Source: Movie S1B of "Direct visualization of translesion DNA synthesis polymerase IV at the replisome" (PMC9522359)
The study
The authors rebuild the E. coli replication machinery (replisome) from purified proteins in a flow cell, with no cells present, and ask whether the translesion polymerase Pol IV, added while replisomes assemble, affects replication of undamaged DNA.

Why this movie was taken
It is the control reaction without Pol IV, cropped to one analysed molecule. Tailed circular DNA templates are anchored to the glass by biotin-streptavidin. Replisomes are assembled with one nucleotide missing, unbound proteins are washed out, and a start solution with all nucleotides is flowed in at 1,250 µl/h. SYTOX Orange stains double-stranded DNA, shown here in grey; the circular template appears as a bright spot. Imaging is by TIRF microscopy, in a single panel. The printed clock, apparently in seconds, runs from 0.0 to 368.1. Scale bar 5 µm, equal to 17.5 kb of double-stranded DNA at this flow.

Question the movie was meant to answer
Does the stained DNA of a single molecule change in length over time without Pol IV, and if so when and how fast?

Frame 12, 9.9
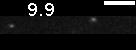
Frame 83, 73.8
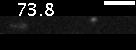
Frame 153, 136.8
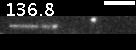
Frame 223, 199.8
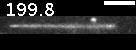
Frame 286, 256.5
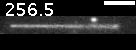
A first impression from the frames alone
A lagging-strand gap stays open for about 70 s, then fills in about 4 s with the fork about 10 µm ahead. Seen: a weakly stained stretch forms just behind the circle at about 110-117 s and stays nearly fixed on the DNA as the circle moves away. It is almost dark at 178.2 s and mostly restored by 189.0 s; the notes time the recovery to 183-187 s, and DNA at the fork does not brighten with it. Established: SYTOX Orange reports duplex, so an SSB-coated single strand looks weak. Inference: an Okazaki fragment was skipped or abandoned, and a polymerase acting far behind the fork filled the gap in one rapid event. That is notable because unbound proteins were washed out and no Pol IV is present. A long wait then fast filling suggests that priming or polymerase arrival limits repair, not synthesis speed. One event in one molecule; no protein is seen.

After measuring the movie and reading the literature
Dim gaps behind the replication fork close late
Behind a moving bacterial replication machine, a dim stretch of new DNA stayed open for about 70 seconds and then mostly disappeared within about 5 seconds, and four other molecules in the same field lost such stretches at different times; whether new DNA was made there is not shown.

The lagging strand is made in pieces, and a missed piece leaves single-stranded DNA that SYTOX Orange should stain weakly. The first reader saw a weak stretch open behind the circle, persist and fill quickly. The opening, persistence and late closing are real; filling is not proved. No protein is imaged, so the tests that would settle it cannot be run here, and one test that could be run came out against filling in this molecule.

The dip leaves the circle at about 115-118 s and holds a notch ratio of 0.40-0.57 until 179 s, against 1.00 ± 0.06 for control positions. It rises to 0.70-0.76 by 187-192 s. In the S1A copy the 10-90% time is 4.6-6.2 s in all four windows, though one wide window in the crop gave 21 s. The fork was then about 10 µm ahead. Recovery is incomplete, near 0.81.

It is not an optical effect: the dip drifts with the DNA, flanks do not step, and the display jump and defocus come earlier. In S1A, of 22 kymographs chosen by eye, 5 molecules including this one gave six fitted closures, at about 159, 171, 174, 185, 199 and 234 s. That asynchrony rules out a shared disturbance. Four of six were under 10 s; two took 11 s and 16-33 s. One further S1A dip stayed open. Elsewhere, sm04 recovered slowly, and dips in sm03, sm05 and sm06 mostly persisted. An automated count was unreliable.

The simplest reading is a gap of about one Okazaki fragment, later filled. But downstream DNA moved about 1 px towards the anchor as the dip closed, which fits shortening of the single strand as well as filling; the other five events shifted outward, weakly. I put synthesis at about 0.6 and collapse at 0.2. The Start mix lacks Pol III*, so a carried-over or waiting polymerase, and a wait set by arrival or priming, are inference.

The paper follows only the DNA end; the text passages, Figs 1-3, 5 and 6 and Fig. S3 that I viewed do not discuss gaps. Fig. 1C does not clearly match this movie. The nearest paper opened, PMC6486552, shows SSB in gaps between Okazaki fragments and says stain alone cannot resolve them. What remains is the timing of individual gaps in stain alone. Two likely relevant papers were unavailable, so I call it a new case of a known kind.

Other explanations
- Collapse or shortening of the single strand without synthesis (about 20%). For: downstream DNA shifts about 1 px inward and recovery is partial. Against: in 5 of 6 fitted events the downstream shift was not inward, weakly measured; SSB was supplied throughout.
- Dye exclusion by bound protein on duplex that later leaves (about 10%). For: no protein is imaged. Against: dips are born at the circle and can last minutes.
- Fixed surface, focus or illumination effect (about 3%). Against: drift with the DNA, steady flanks, asynchronous closures.
- Within the filling reading, slow filling seen as a step (about 15%). For: 21 s fit in one window, slow A27, and sm04 rising from 0.47 to 0.80 over about 220-350 s. Against: flat depth for 60 s beforehand and 5-6 s in all four S1A windows.

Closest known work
- PMC6486552 (opened, keyword passages) is nearest. Same: E. coli rolling circle with SYTOX Orange; labelled SSB marks gaps between Okazaki fragments when free polymerase is absent, and free polymerase is said to fill gaps rapidly. Differs: it states that stain alone cannot resolve the gaps, and the passages read do not follow one gap closing. Left as new: the timed opening and late closing of individual dips in stain alone, in 5 of 22 molecules.
- PMC5419744 (opened, keyword passages): Pol III stays at fixed sites behind the fork, thought to be Okazaki 3' ends; no stain gap followed in the passages read.
- PMC4041431 (opened, keyword passages): lagging-strand events and processivity; no gap refilling in the passages read.
- Graham et al. 2017 and Georgescu et al. 2012 are leads from memory on uncoupled synthesis and gaps. Not available; they may already contain this.

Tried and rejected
Static dark spot, shared flow or focus event and display scaling: tested and rejected. First background rows lay outside the image; redone. Automated dip count rejected as unreliable: 18 of 22, triggered beside bright spots. Landmark shift was inward here and outward but poorly measured elsewhere, so it does not settle filling against collapse. Comparison with Pol IV not made: too few long molecules in sm03.

